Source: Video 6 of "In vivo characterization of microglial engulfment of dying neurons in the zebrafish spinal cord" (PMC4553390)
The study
The authors use a 405 nm laser to injure single spinal motor neurons in live, anaesthetised, agarose-embedded zebrafish (2-5 days old), and film how microglia behave by confocal time-lapse.

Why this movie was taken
It is an Imaris 3D rendering of the same recording as Supplementary Video 5, made to show microglial shape that plain confocal images resolve poorly. One spinal motor neuron is UV ablated. Green: spinal neurons (GFP; probably the islet1:GFP line, not stated for this movie). Red: microglia (mCherry, probably mpeg1:mCherry, which labels only a subset, so unlabelled microglia may be present). In the study, microglia are rendered as computed surfaces. Red signal outside the band of green cells is not identified. Single view. Interval 5 min per frame; Video 5 is stated to last about 3.5 h. The small printed clock starts at 0 but its later readings seem not to match this, so do not rely on it. The file may repeat frames. Scale bar 20 µm.

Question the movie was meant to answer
What do the position and three-dimensional shape of labelled microglia do over time after a single spinal neuron is ablated?

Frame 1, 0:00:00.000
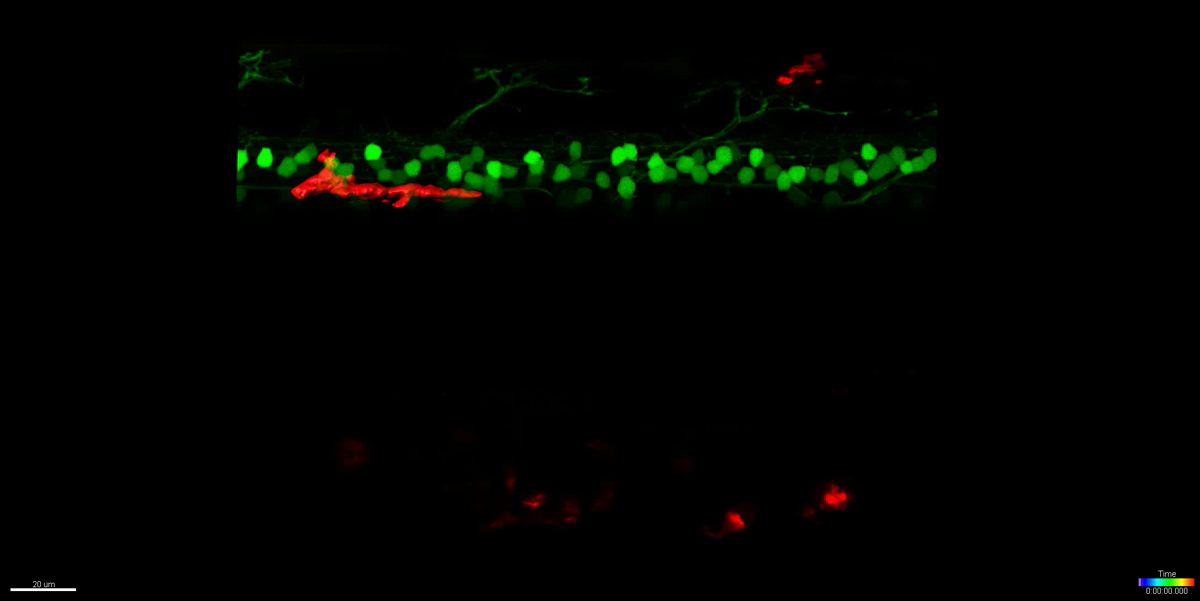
The spinal cord of a living zebrafish larva holds a row of GFP-labelled neurons, probably mostly motor neurons, whose cell bodies are packed in a band. From this band, thin axons leave and branch into arbors, probably over the muscle they innervate. Among the neurons live microglia, the resident macrophages of the central nervous system. In other work, microglia survey their surroundings by extending and retracting processes, and dying neurons draw them in with signals such as released nucleotides, then expose "eat-me" lipids that trigger engulfment. Killing one neuron with a laser tests whether a nearby microglia reshapes, moves toward the damage and takes up the remains.

At the start, one mCherry-labelled microglia, or possibly two touching cells, stretches almost 60 µm along the edge of the neuron band opposite the arbors. Its thick end sends a stout arm between cell bodies, where the overlap with GFP could be close contact or simply depth projection. A long process and a short side branch suggest a polarised, surveying or migrating cell. The neurons look rounded and intact, so the injured one cannot be picked out, and whether this microglia is already responding is unknown. The mCherry signals elsewhere could be peripheral macrophages or autofluorescence.

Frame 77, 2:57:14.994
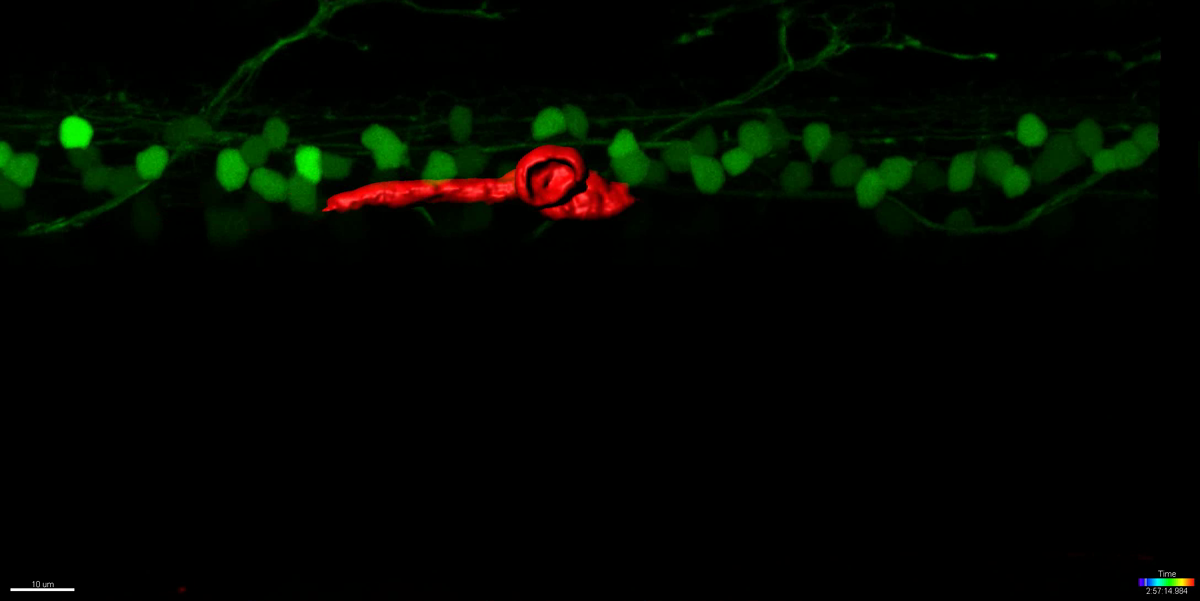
The microglia has travelled along the cord and built what looks like a phagocytic cup, within about 20 min if frames are 5 min apart. The thin process was the leading end: the cell withdrew its side arm from between the neurons, stretched to about 70-75 µm and thinned behind a swollen tip. Its bulk then shifted to the front and the tail pulled in, leaving it about 50 µm long, with its tip about 55 µm and its tail about 65 µm farther along. This suggests a process reaches the target first, and the body follows, probably by actin-driven protrusion and rear contraction.

At the front, the membrane forms a round rim about 11 µm across, wide enough for a neuron soma, probably shaped by actin assembling around a target. One bright GFP soma at this place vanishes in the first step, before the tip arrives, while the other somata only dim. It is probably the ablated neuron, the candidate I could not pick out. The arrival fits attraction by the dying cell, though one microglia without a control cannot show it. Uptake is unproven: no GFP is visible inside, but the target had already lost its GFP, so that absence says little. An mCherry cell beyond the arbors also stretches to about 24 µm, so this microglia is not the only mobile one.

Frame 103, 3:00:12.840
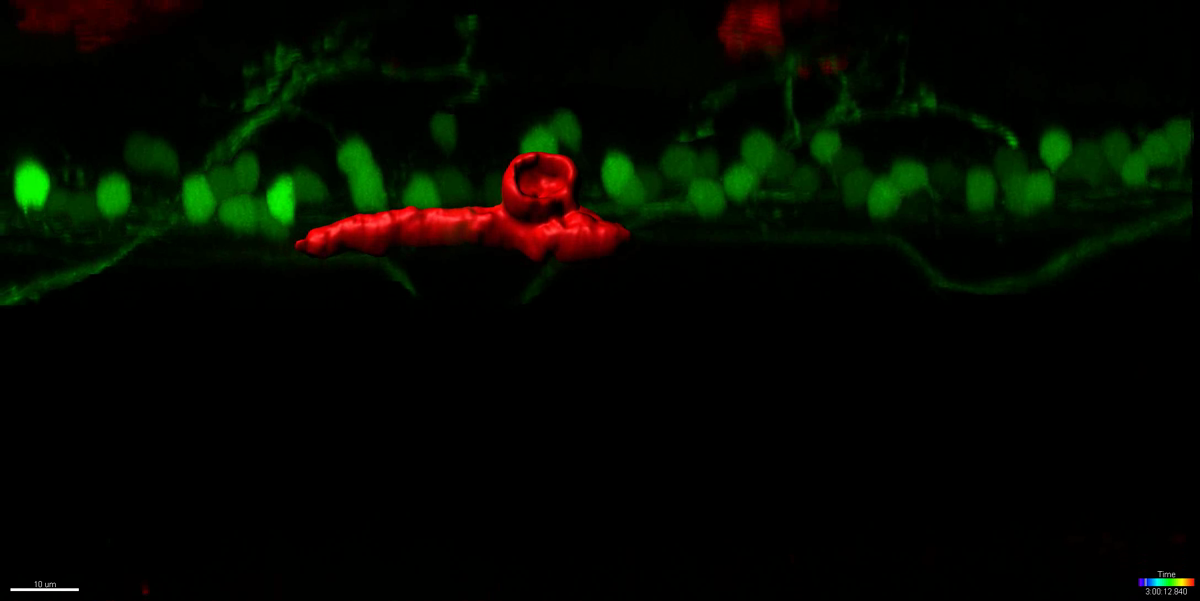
The microglia appears to hold its position and shape here. The spinal cord is being turned in three dimensions at essentially one moment, so the tail's apparent thickening and the rim's change of outline come from the viewing angle, not from movement.

The turn shows that the ring has depth: the microglia raises a curved wall around a hollow, still joined to its elongated body among the neurons. This strengthens the phagocytic-cup reading, in which actin probably pushes membrane around a target while the body anchors it. The hollow still looks open and shows no GFP, as expected if its target is the soma that lost its fluorescence, though the target may also lie hidden or be absent. The opening could also be a vacuole or cell body cut off at the edge of the imaged volume, so engulfment remains unproven.

Neighbouring somata and axons keep their arrangement, with no sign of spreading damage. The tilt brings mCherry patches beyond the arbors back into view. One of them was absent when its place was visible at the start, so an mCherry cell has arrived there since. It lies more than 50 µm from the cup, and nothing links its arrival to the injury.

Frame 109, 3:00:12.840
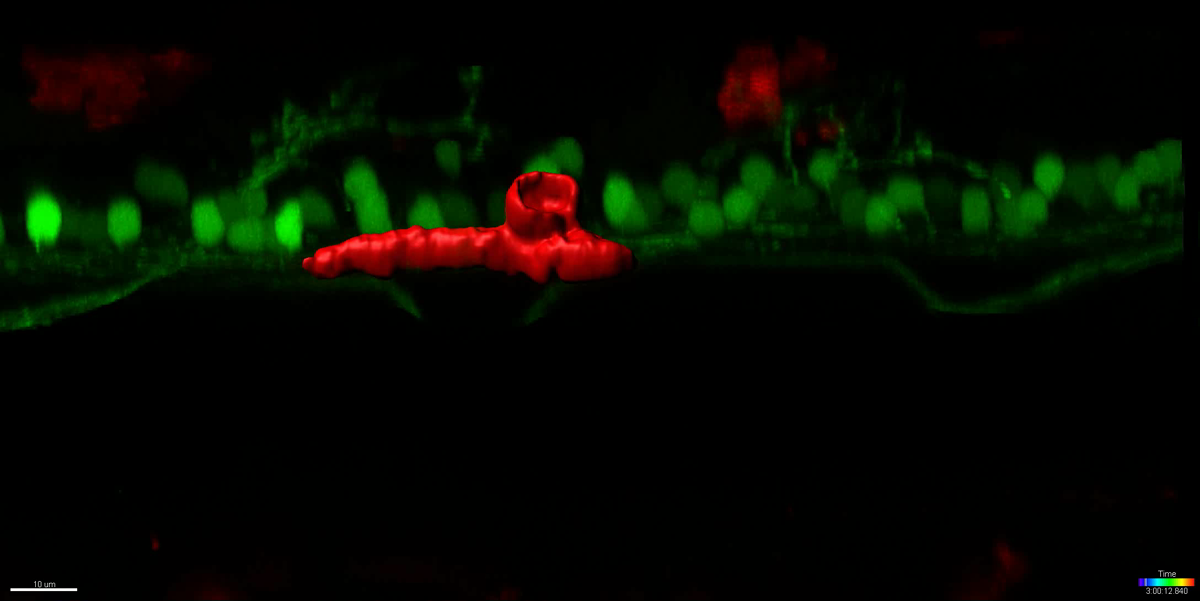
The microglia does not move or reshape here. The same moment is still being turned, and neurons, axons and microglia all shift together, so this interval adds anatomy rather than behaviour.

Seen more from the side, the ring is the mouth of a short, tube-like pocket that the microglia raises from its body, near the thicker end. Part of a smooth inner wall is now visible, but a gap remains near the base, where only a slim strut joins the rim to the body. The membrane therefore seems to wrap its target incompletely, as an unfinished phagocytic cup would, although the gap could also be where dim mCherry fell below the surface threshold.

The pocket still shows no GFP. The intact somata next to it stay outside its rim, so they are probably neighbours rather than cargo. Whether it holds remains of the ablated neuron that have lost their fluorescence cannot be told.

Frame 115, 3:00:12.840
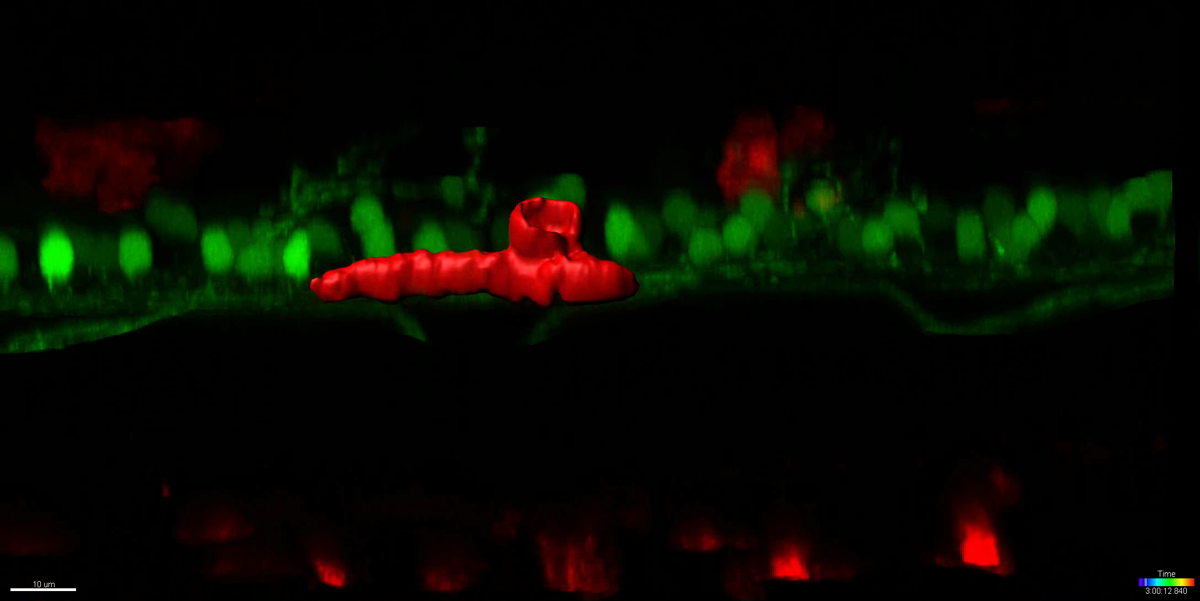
The microglia stays as it was: this is still the same moment being turned, and the cell keeps its form while neurons and fibres tilt with it.

The new angle clarifies how the pocket is built. The gap at its base now looks wider, and the inner face of the far wall shows through it, so the pocket opens at its side as well as at its mouth. My "tube-like" description was therefore too closed: the microglia makes a curved wall bridged to its body by a slim strut. That could be a cup still extending around a target, or processes that have met to form a loop. Dim membrane missed by the surface threshold could also leave such a gap.

The elongated body appears to lie along the longitudinal GFP-labelled fibres, with the pocket rising into the soma row, perhaps anchored beside axons while it probes a cell-body site. No GFP cargo is visible. The mCherry patches far from the cord enter through the tilt, so they do not show recruitment.

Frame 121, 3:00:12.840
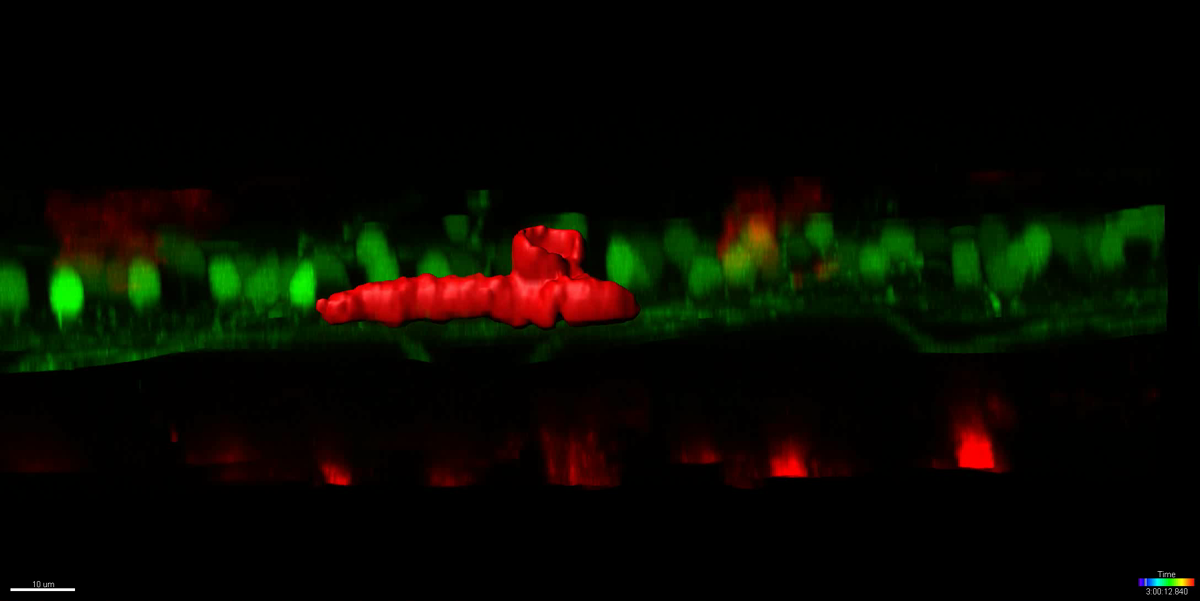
The microglia is unchanged: the clock is still stopped and the whole cord turns as one, so nothing here shows migration or uptake.

From this more edge-on angle, the cell body keeps its length of about 50 µm and its thickness, so it is a rounded rod rather than a flat sheet, a shape that would suit a cell squeezed along the longitudinal fibres. The gap beside the strut persists, so it belongs to the reconstructed cell and is not an effect of one viewpoint. A groove in the body near the pocket's base could mark a fold where membrane is drawn into the pocket, or a boundary with a second, touching cell.

The GFP soma behind the pocket still lies beyond its rim, and no cargo is visible. Farther along, mCherry now overlaps several somata only because the turn lines them up, so this overlap is not evidence that other macrophages are contacting or engulfing neurons.

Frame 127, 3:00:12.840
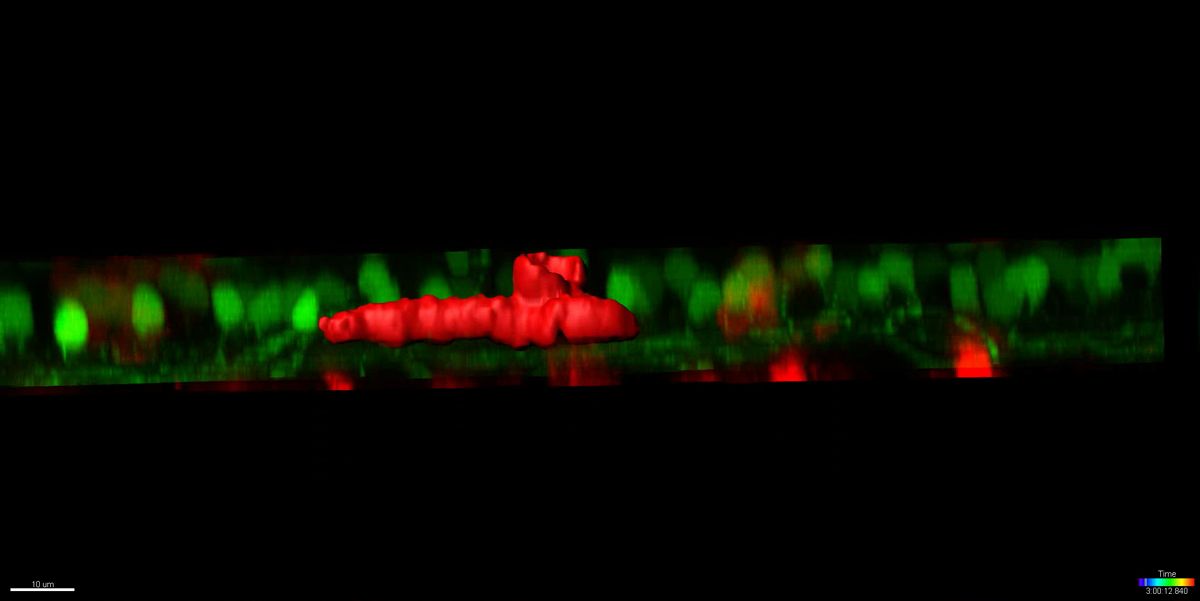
The microglia is again unchanged. The clock is stopped and the cord is only being turned, now almost edge-on, so no migration, closure or uptake occurs.

This angle weakens the phagocytic-cup reading. The pocket rises about 7 µm from the rod-shaped body, and its mouth ends almost exactly at the upper face of the imaged slab, where nearby GFP somata also look cut flat. The microglia may therefore continue beyond the recorded depth. A rendered surface cut there can look hollow, so the "open mouth" could be a sliced process or cell body. The side gap is not explained by that cut alone, so a real cup or loop remains possible.

The groove near the pocket's base now looks like a deeper notch, keeping both a membrane fold and a second, touching cell possible. The mCherry now overlying the fibre tract was lined up with it by the turn, so it does not show macrophages entering the cord.

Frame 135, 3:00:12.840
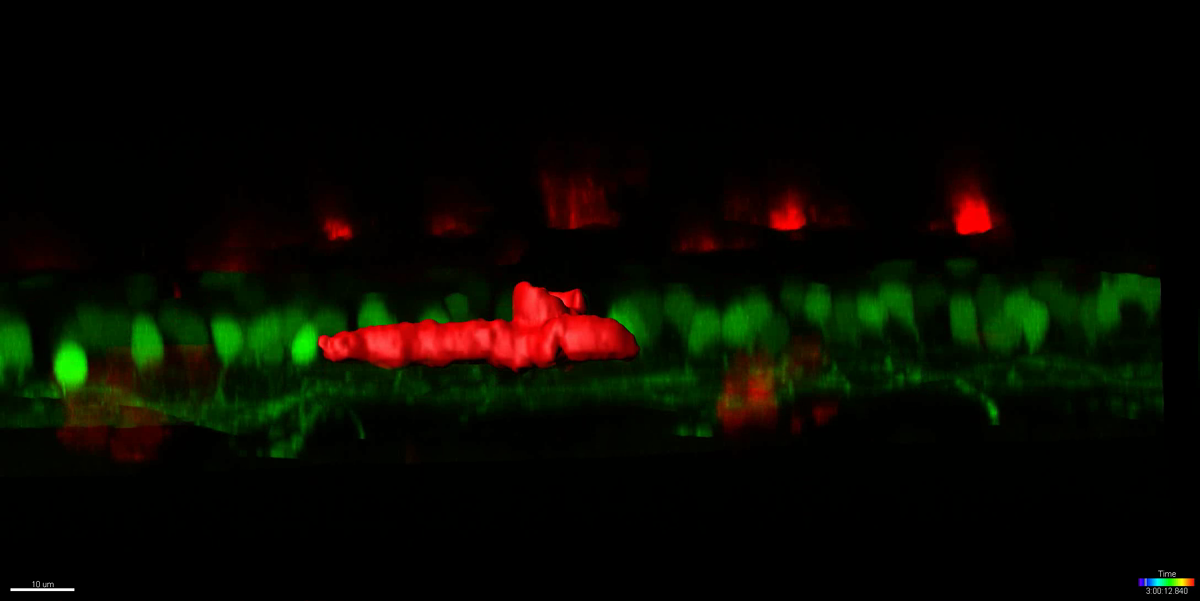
The microglia still does not move or reshape. The clock is stopped and the cord is being turned past edge-on to its opposite face, so this adds anatomy but no new behaviour.

From this side, the microglia's raised part looks less like a continuous cup wall: a stout pillar stands on the rod-shaped body, and a thinner bar runs from its top, with a gap beneath. That fits a branched or looped process at least as well as an unfinished phagocytic cup, and no GFP cargo appears in the gap. The notch in the body persists, so it is part of the reconstructed surface, still either a fold or a contact between two cells. The body remains alongside the boundary between somata and longitudinal fibres.

The mCherry patches separate from the neurons in opposite directions, so they lie on both sides of the soma row. The somata they seemed to overlap now show clean GFP, confirming that the overlap was projection and not engulfment.

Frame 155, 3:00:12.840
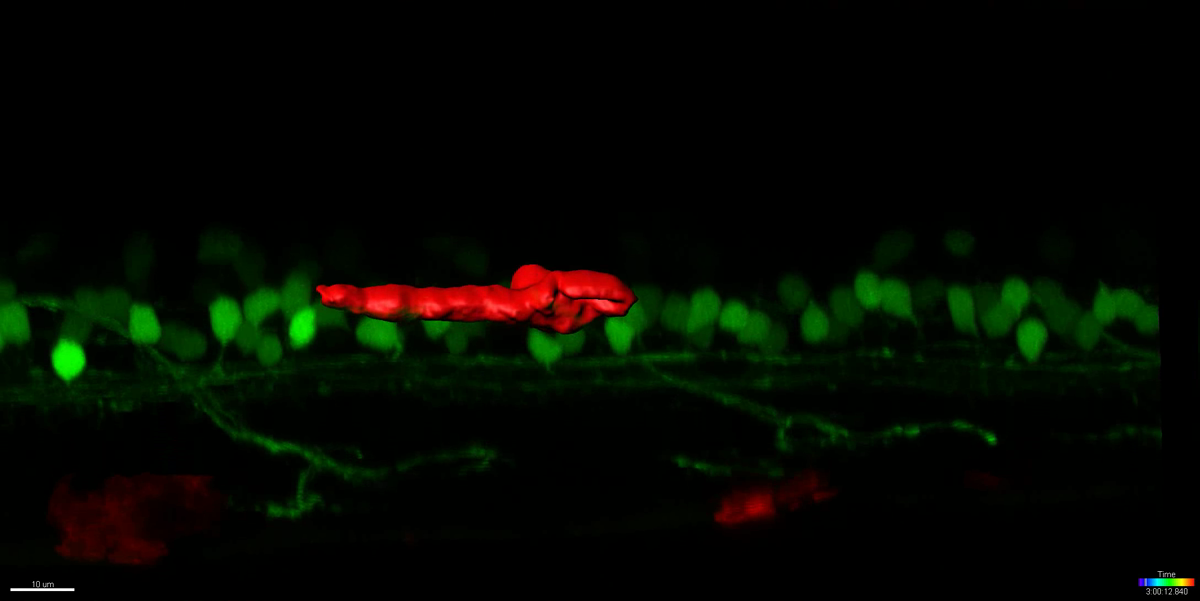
The microglia holds its shape and position. The clock is still stopped and the cord is only being turned, so the change in outline shows neither migration nor uptake.

The body now lies over the soma row. Intact GFP somata emerge beneath it, some tapering into thin neurites that run to the longitudinal fibres. I earlier placed the body along those fibres, but this was largely projection: somata separate the two, so the cell probably contacts cell bodies more than the tract. Because it can hide live neurons, missing GFP beneath it is weak evidence for the ablation site.

The notch opens into a split at the thick end, with a smooth bar above an irregular lobe and a narrow gap between them. This fits a forked or looped process, a partly wrapped cup, or two touching cells. The gap shows no GFP cargo. The neighbouring somata are smooth and the motor axons continuous out to their branches, so there is no visible spreading injury.

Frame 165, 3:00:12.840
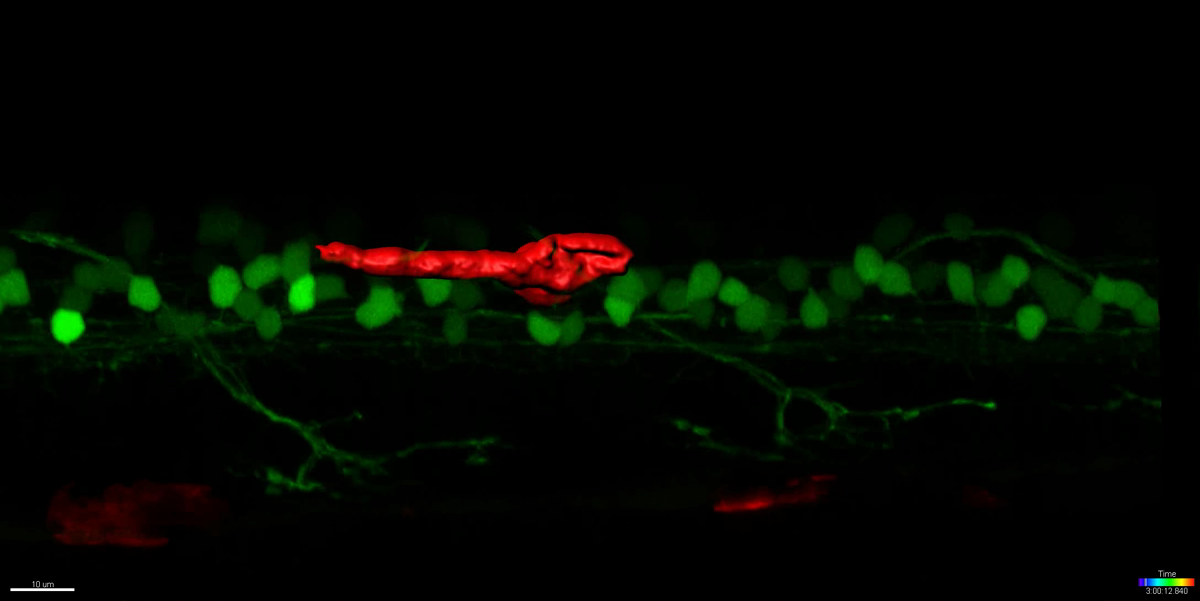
The microglia keeps its form: the clock is still stopped, and the cord is being turned toward a flatter view of its opposite face, so there is again no migration or uptake.

More somata separate from the microglia as its body swings to the edge of the row away from the motor arbors. My last note, placing it over the row, therefore overstated its contact with cell bodies. The rod narrows slightly, so it is probably oval in section, though confocal blur in depth could add to that.

The dome at the thick end sinks behind the body and a lobe emerges below. This is probably the raised part seen from its far side, so the pocket's mouth now faces away. The narrow slit between bar and lobe persists without GFP cargo, leaving cup, loop and two touching cells all possible.

A GFP axon arching over distant somata and a looped motor branch come into view intact. One mCherry patch flattens to a streak, suggesting a thin sheet rather than a rounded macrophage.

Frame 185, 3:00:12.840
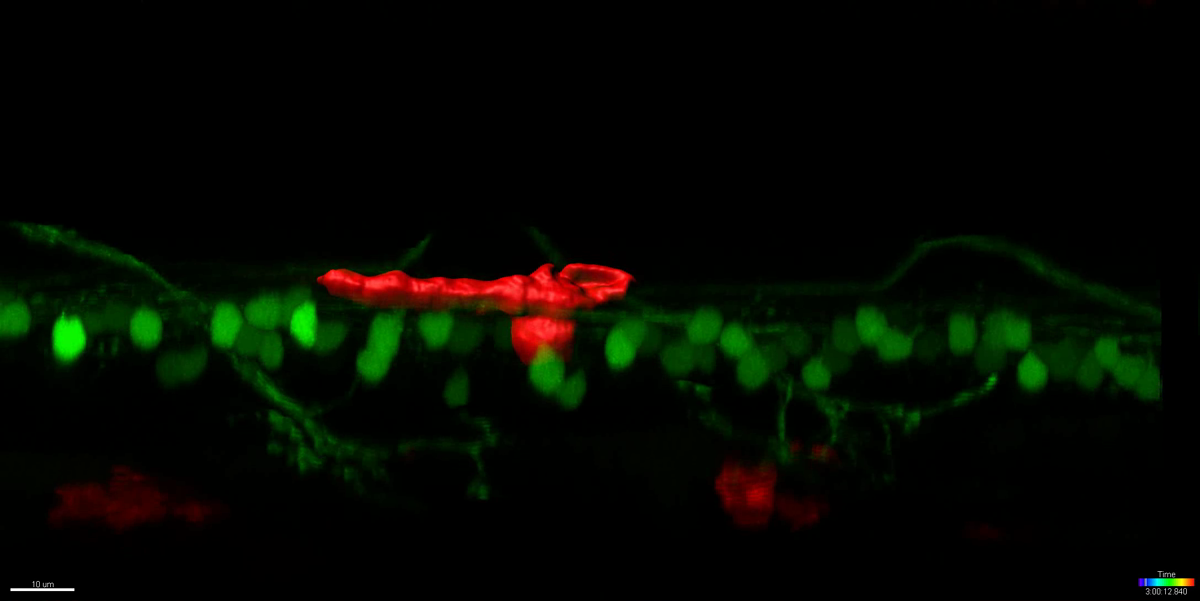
The microglia does not move, and no uptake occurs: the clock is still stopped, and the neurons and axons turn with the cell toward another edge-on view.

The turn shows two separate features on the thick end. A loop about 11 µm long curves off the tip of the rod-shaped body, with a hollow centre that widens as we look more directly into it. The rounded lobe, about 9 µm wide and still best read as the far side of the raised pocket, projects into the soma row just behind that loop. The bar I had been treating as part of the pocket belongs to this loop instead. The cell may therefore probe in two directions, with a looped tip and a stout, cup-bearing arm, although a dim seam at the lobe's base still allows a second cell behind the first.

The lobe's end now overlaps an intact GFP soma, but the overlap appeared with the turn, so it shows neither contact nor engulfment. No GFP cargo fills the loop. Two thin neurites beyond the body also come into view, apparently unbroken where visible.

